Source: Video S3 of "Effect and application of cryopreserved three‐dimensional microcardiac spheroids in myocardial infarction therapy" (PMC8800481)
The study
The authors make cardiomyocytes (heart muscle cells) from human pluripotent stem cells, look for a surface protein that could be used to purify them, and test ways of storing them and transplanting them into a rat model of myocardial infarction.

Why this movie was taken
The text cites Live Images S2 to S4 together, with the selection of individual cells for a single-cell array used to search for a surface marker. The cells came from either an NKX2.5-eGFP reporter human embryonic stem cell line or human induced pluripotent stem cells; the caption does not say which is shown here. The file number (s006) differs from the video number, so the match to the text is not certain. The view is a single greyscale transmitted-light panel that looks like phase contrast, with sparse separate cells, some elongated and some round, and black side borders. No fluorescence is visible. No clock or scale bar is printed, and frame interval and magnification are not given.

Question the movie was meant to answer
Does any individual cell in the field change shape or move over time, and if so which cells and in what pattern?

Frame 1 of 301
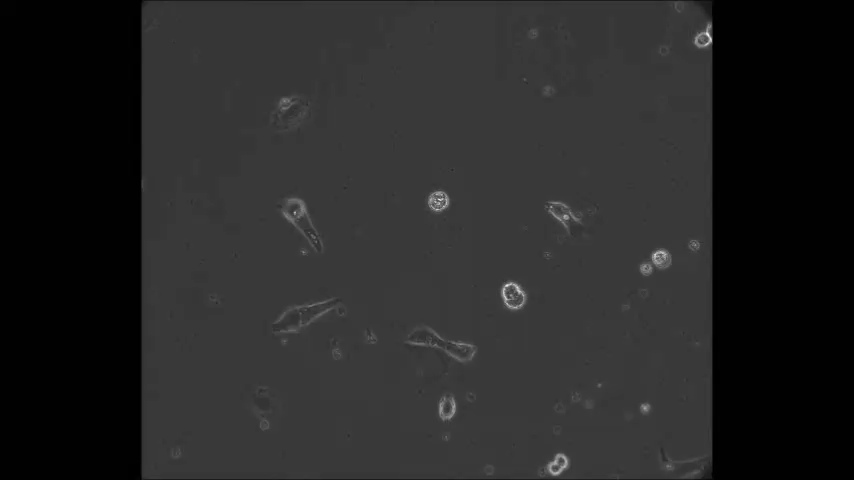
These are probably the dissociated progeny of a cardiac differentiation of human pluripotent stem cells, plated so sparsely that most cells stand alone. Such cultures usually mix cardiomyocytes with non-muscle cells. In other work, immature cardiomyocytes of this kind often fire spontaneously: the membrane depolarises, calcium enters through L-type channels and triggers further release from the sarcoplasmic reticulum, calcium binds troponin, and the sarcomeres shorten until calcium is pumped away. Without gap-junction partners, each isolated cell must set its own rhythm. A cell that shortens and relaxes repeatedly would therefore identify itself as working muscle, a functional criterion for choosing single cells in the search for a surface marker, whereas slow migration or protrusion would not.

At the start, several cells have adhered and spread: a tapered cell with a broad head, a spindle, a waisted cell flared at both ends, and a small cell with forked processes. Anchored ends like these let internal tension pull against the substrate. Other cells remain round and phase-bright, some paired, so they are thick and poorly spread; they could be weakly attached, dying or, for the pairs, clumped or dividing. Small particles nearby are probably debris from dissociation. Shape alone cannot establish cardiac identity, and one frame cannot show beating.

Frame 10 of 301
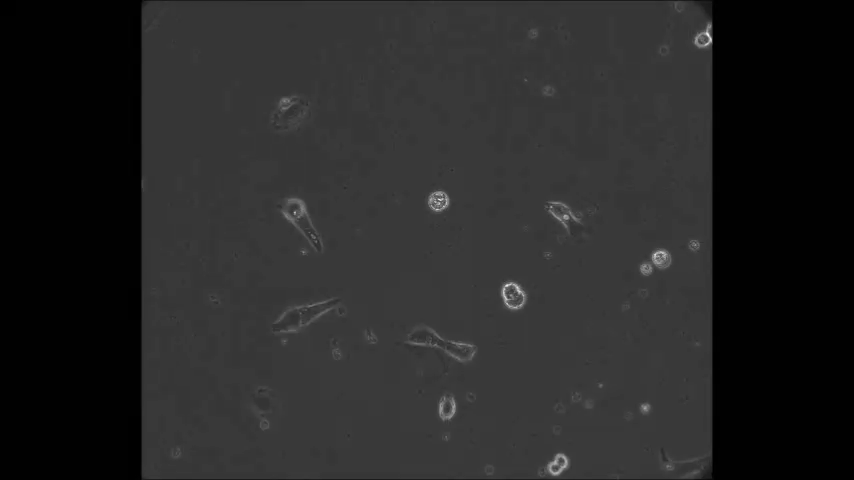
No cell visibly contracts, migrates or changes its spread over these ten frames. The tapered cell, the spindle, the waisted cell and the forked cell keep their outlines and the positions of their ends, and the round cells stay round and in place. The slight differences in fine texture are no larger than video compression would produce, so they do not count as shortening.

For the adhered cells, this means that adhesion and internal tension are balanced for now. A cardiomyocyte could look like this in diastole, with cytosolic calcium low and few cross-bridges cycling, and so could a non-muscle cell that never beats. With the frame interval unknown, the stretch may simply fall between two beats of a slow pacemaker, so this quiet period does not rule out any cell as muscle.

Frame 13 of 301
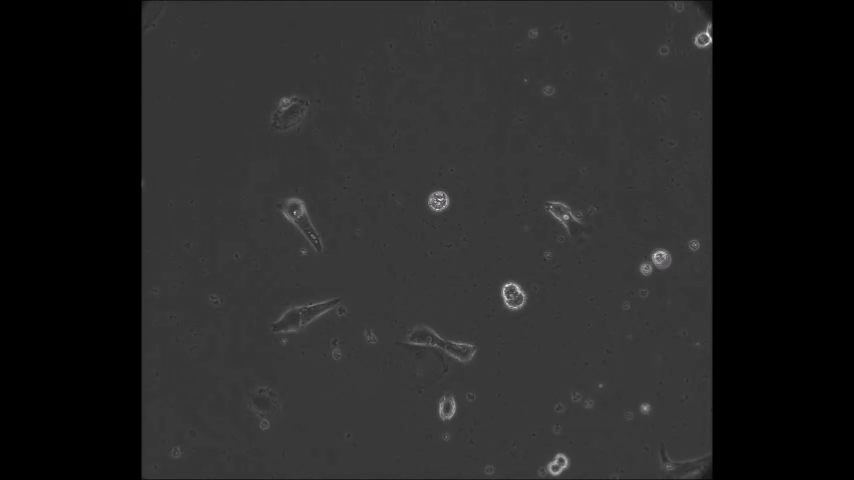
No cell contracts or moves in this short interval. The tapered cell, the spindle, the waisted cell and the forked cell keep the same length, width and end positions, and the round cells stay round. Fine detail sharpens across the whole field at once, including empty substrate, so it reflects the video encoding rather than a cellular response.

The clearer view does show the very flat cells better: one near the tapered cell with a granular margin, and a fainter one below the spindle. They are thin enough to give little phase contrast, so a small contraction in them could be missed more easily than in the thicker elongated cells.

The spread cells therefore still hold steady tension against their adhesions. Three more quiet frames lengthen the rest period only slightly, and a slow pacemaker or a non-muscle identity remains possible for each cell.

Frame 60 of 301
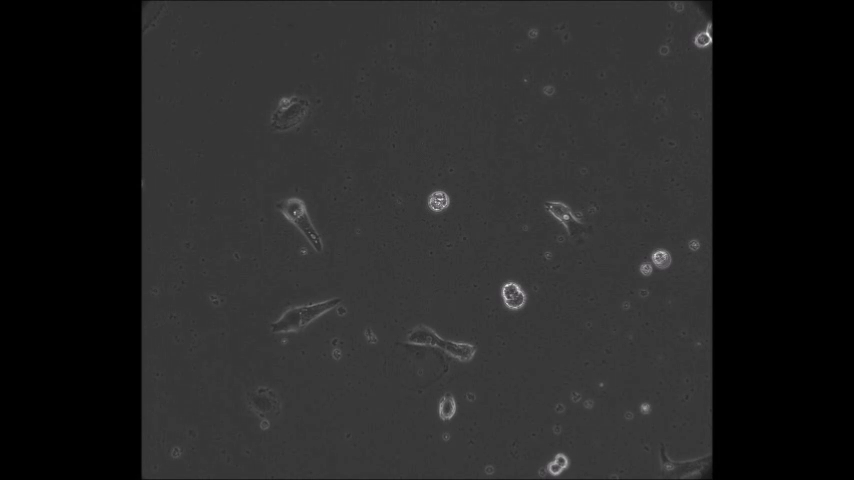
Three objects now contract, each at its own time, which makes them the first good candidates for working cardiomyocytes. The larger joined round pair, between the lone round cell and the forked cell, moves first: at frame 14 its cleft and the flank facing the forked cell shift together by about 2% of its length, then return by about frame 40. The lone round cell follows at frames 46 to 52. Its granules rearrange, one side bulges and its long axis grows by about 3%, as would happen if shortening along some fibres pushed cytoplasm outward elsewhere; it is still mostly contracted at frame 60. The waisted cell starts at frame 58, when the margin of the lobe farther from its flat edge pulls inward by a few per cent of the lobe's width, while its other lobe barely moves.

The fast onset and slower return of the pair fit sarcomeres that shorten on a calcium rise and relax as calcium is pumped away, though calcium is not reported here. Fluid movement is unlikely, because neighbouring cells stay still at the same moments. In dissociated human cardiomyocytes the outline can stay fixed while only the interior moves (PMC3984432), so round, poorly spread cells can be muscle too.

The tapered cell, spindle and forked cell show no such motion. A faint curved margin beneath the waisted cell and a thin film between the forked cell's prongs are probably flat lamellae.

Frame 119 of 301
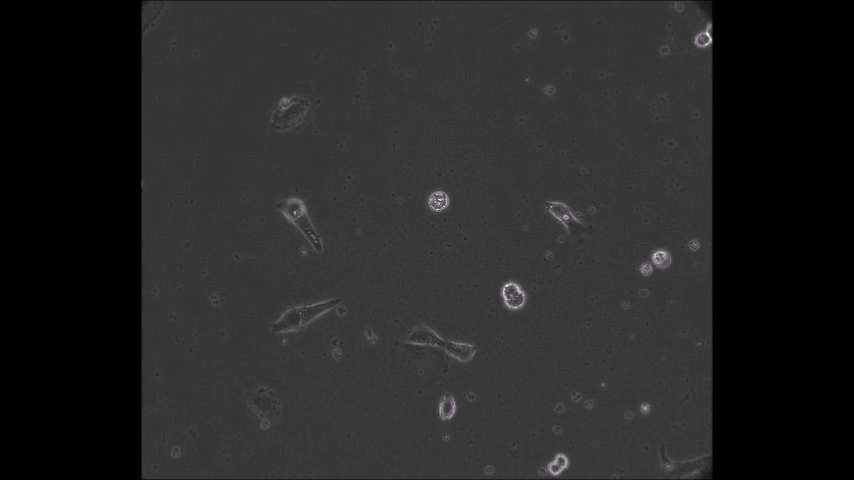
The waisted cell and the lone round cell relax in this interval, and the joined round pair completes a second beat. The waisted cell's outer lobe springs back between frames 66 and 77, so the narrowing at frame 60 was a shortening followed by recovery, with elastic recoil from the anchored ends probably helping to restore the shape. The lone round cell relaxes more slowly: much of its shape change has gone by about frame 77, and a small remainder fades until about frame 100. Slower calcium removal or a more loosely anchored cell body could each explain that; neither is measured.

The joined pair begins to move at frame 71, is fully contracted by frame 77 and relaxes between frames 90 and 100. Its cleft and flank shift in the same direction as in the beat at frame 14, roughly 60 frames earlier. A stereotyped motion that repeats and reverses fits a pacemaking cardiomyocyte far better than division or slow rounding. Both halves move together, so they may be electrically coupled, mechanically joined or one binucleate cell.

The tapered cell, spindle and forked cell keep their lengths and anchor points, and no motion above the image variation can be found in them.

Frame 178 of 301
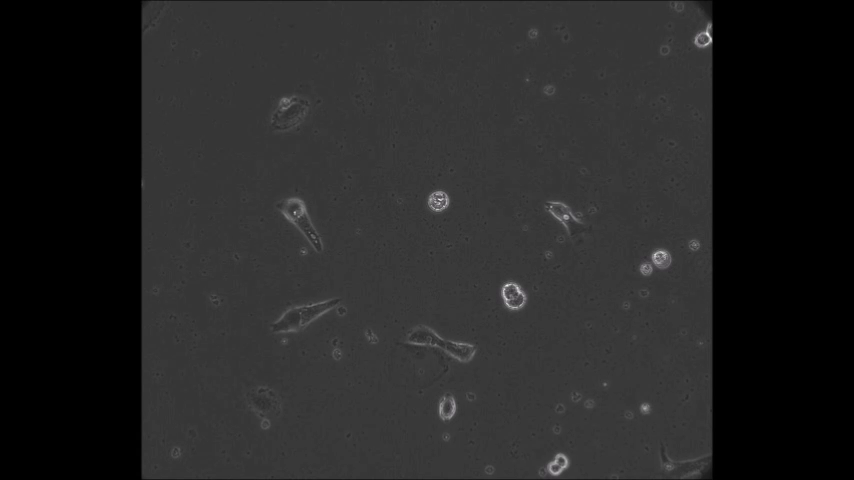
The waisted cell and the joined round pair both beat again, which turns single movements into repeated ones. The waisted cell's outer lobe pulls in at frame 140, about 82 frames after its first contraction, in the same place and direction, and relaxes from frame 154. Its other lobe stays almost still, so the contractile material probably lies mainly in the outer lobe, or the two lobes belong to different cells.

The joined pair contracts over frames 140 to 147 and relaxes by about frame 165, then contracts again at frame 178. The spacing between its onsets shortens from about 60 to 70 frames to about 38, so its rhythm is irregular. An early discharge of an immature pacemaker could do this. The pair and the waisted cell happen to start together at frame 140, but only the pair fires again by frame 178, so there is no sign that one drives the other.

The lone round cell stays relaxed throughout, which makes it a much slower beater than these two. The tapered cell, spindle and forked cell hold their ends and shapes; they may be quiescent cardiomyocytes or non-muscle cells.

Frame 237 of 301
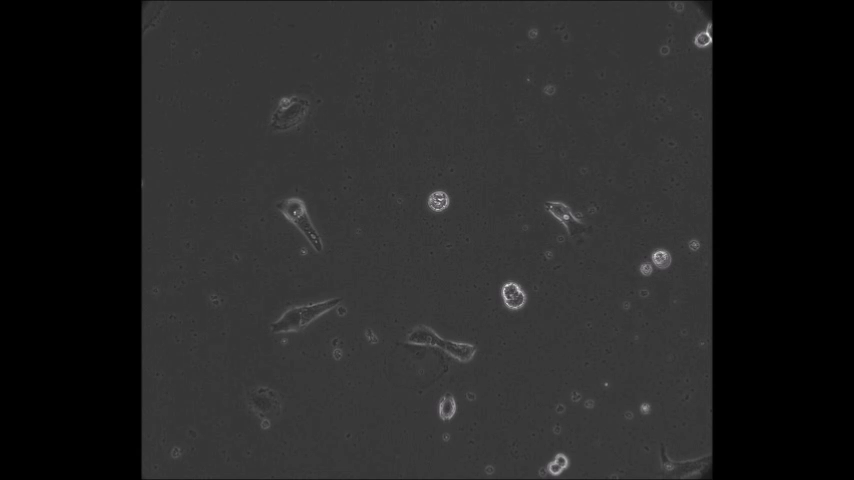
The joined round pair relaxes from its early beat and the waisted cell contracts a third time. The pair holds its shortened shape until about frame 190, returns by about frame 203, and then rests through frame 237. The waisted cell's outer lobe pulls in again at frame 216 and relaxes at frame 228. Its onsets so far are spaced about 82 and 76 frames apart, a steadier rhythm than the pair's. Two rhythms that differ within one field suggest that each object paces itself, as expected for cells without gap-junction contact between them.

The lone round cell remains relaxed. The forked cell keeps both prongs, the film between them and the bright inclusion in its body in place, and the tapered cell and spindle keep their ends, so none of these shows either the inward pull of shortening or the advance of a leading edge. In other work, a minority of human stem-cell-derived cardiomyocytes do not beat on their own (PMC8699770), so stillness does not exclude cardiac identity.

A tiny particle between the contracting cells and the floating debris drifts slowly one way, unlike the back-and-forth motion of the pair and the waisted cell, so flow of the medium does not explain their beats.

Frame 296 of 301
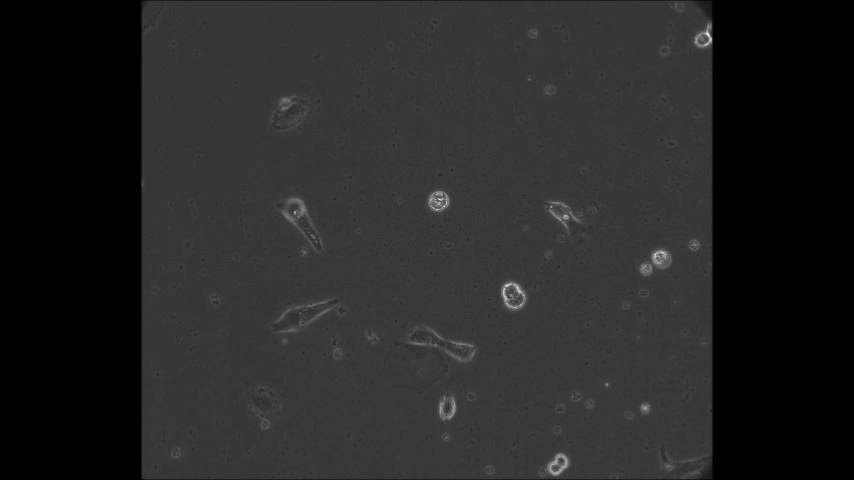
The joined round pair beats again and the lone round cell fires its second contraction. The pair shortens over frames 242 to 247 and relaxes by about frame 261, some 64 frames after its previous onset, so it has returned to roughly its earlier spacing. The lone round cell starts at frame 266 and is fully contracted by frame 272, about 220 frames after its first onset. Its granules rearrange and its long axis lengthens much as before, but by about 70% as much, and it is partly relaxed by frame 296. The recurrence shows that its first movement was not a one-off change in adhesion. A slow diastolic depolarisation could explain the long rest, though membrane potential is not reported.

The waisted cell does not contract here. At its earlier spacing a beat would be due around frame 290 to 298, so the rest is not yet evidence of a stop.

The tapered cell, spindle and forked cell hold their ends and widths. Two tiny free particles drift by about the same small amount in one direction, which fits slight movement of the medium around anchored cells.

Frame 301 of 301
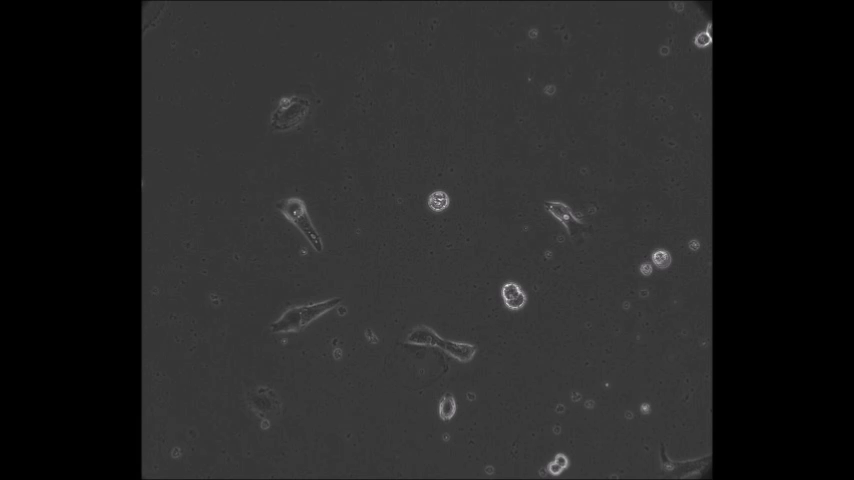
The joined round pair starts one more beat as the movie ends. At frame 298 its cleft and the flank facing the forked cell shift again in the usual direction, about 56 frames after the previous onset, and it is still contracted at frame 301, so this relaxation is not recorded. The lone round cell continues to relax from its second contraction and is close to its resting shape. The opposite directions of these two neighbours at the same moment argue against a shift of the stage or focus.

The waisted cell remains at rest. The tapered cell, spindle and forked cell keep their ends; the spindle's thin tip moves no more than the image variation, so there is no sign of retraction.

By the end, then, the joined pair, the lone round cell and the waisted cell's outer lobe have each shortened and recovered more than once, at different rates, and are probably cardiomyocytes. The cells that stayed still may be resting cardiomyocytes, non-muscle cells or inviable cells, or may twitch too weakly to resolve.

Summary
The cells are probably dissociated progeny of a human pluripotent cardiac differentiation, plated so sparsely that most lack neighbours. In other work, an isolated cardiomyocyte can beat by itself: depolarisation admits calcium, the sarcoplasmic reticulum releases more, and sarcomeres shorten until calcium is cleared. Here, three objects contract and recover repeatedly by small amounts. The larger joined round pair begins a beat at about frames 14, 71, 140, 178, 242 and 298. The lone round cell begins at about frames 46 and 266 and relaxes more slowly. The outer lobe of the waisted cell begins at about frames 58, 140 and 216. The tapered cell, spindle and forked cell stay spread and still, with adhesion balancing tension. Tiny free particles drift slowly one way, unlike the reversible motion of the beating cells. The frame interval is unknown, so no rate in beats per minute can be given, and the picture is renewed only about once every six frames, so onset times are uncertain by about that much.

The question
Yes. Three objects change shape, each in a repeated twitch-and-return pattern, and no adhered cell migrates. The joined pair beats most often, with onsets mostly 56 to 69 frames apart and one early beat after about 38. The waisted cell's outer lobe beats every 76 to 82 frames, and the lone round cell once in about 220. Apart from a shared start at frame 140 the pair and the waisted cell keep separate times, so the rhythms look independent. Movements are only a few per cent of cell size, and neighbouring cells are still while they happen, which argues against stage, focus or fluid motion. A round cell at the edge of the field beyond the forked cell may also twitch about every 50 frames (near frames 27, 77, 178, 228 and 279), but this is too faint to be sure. Contraction makes cardiac identity likely for the three clear cases; without calcium or marker signals it is not proven. Stillness does not exclude it, since some human stem-cell-derived cardiomyocytes do not beat (PMC8699770) and weak twitches could be lost.

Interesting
First, two of the three clear beaters are round and poorly spread, while the tapered cell, spindle and forked cell do not visibly contract. Shape would therefore have been a poor guide for picking muscle cells. Round cells may simply show internal motion more readily because they are bright and loosely anchored. Confidence in the beating is high, in the explanation low; calcium imaging with later troponin staining of the same cells would test it.

Second, only the outer lobe of the waisted cell pulls in, while the other hardly moves. It could be one cell with its myofibrils on one side, or a muscle cell joined to a non-muscle cell, which matters when selecting single cells. Confidence in either reading is low; membrane, nuclear and sarcomere stains would tell.

Third, both halves of the joined pair move together and the cleft persists through every beat. Two coupled cardiomyocytes, one beating cell dragging a passive partner, or one binucleate cell would all look like this. I slightly favour two joined cells, with low confidence. Separate calcium traces from each half, with connexin 43 and DNA staining, would separate these.

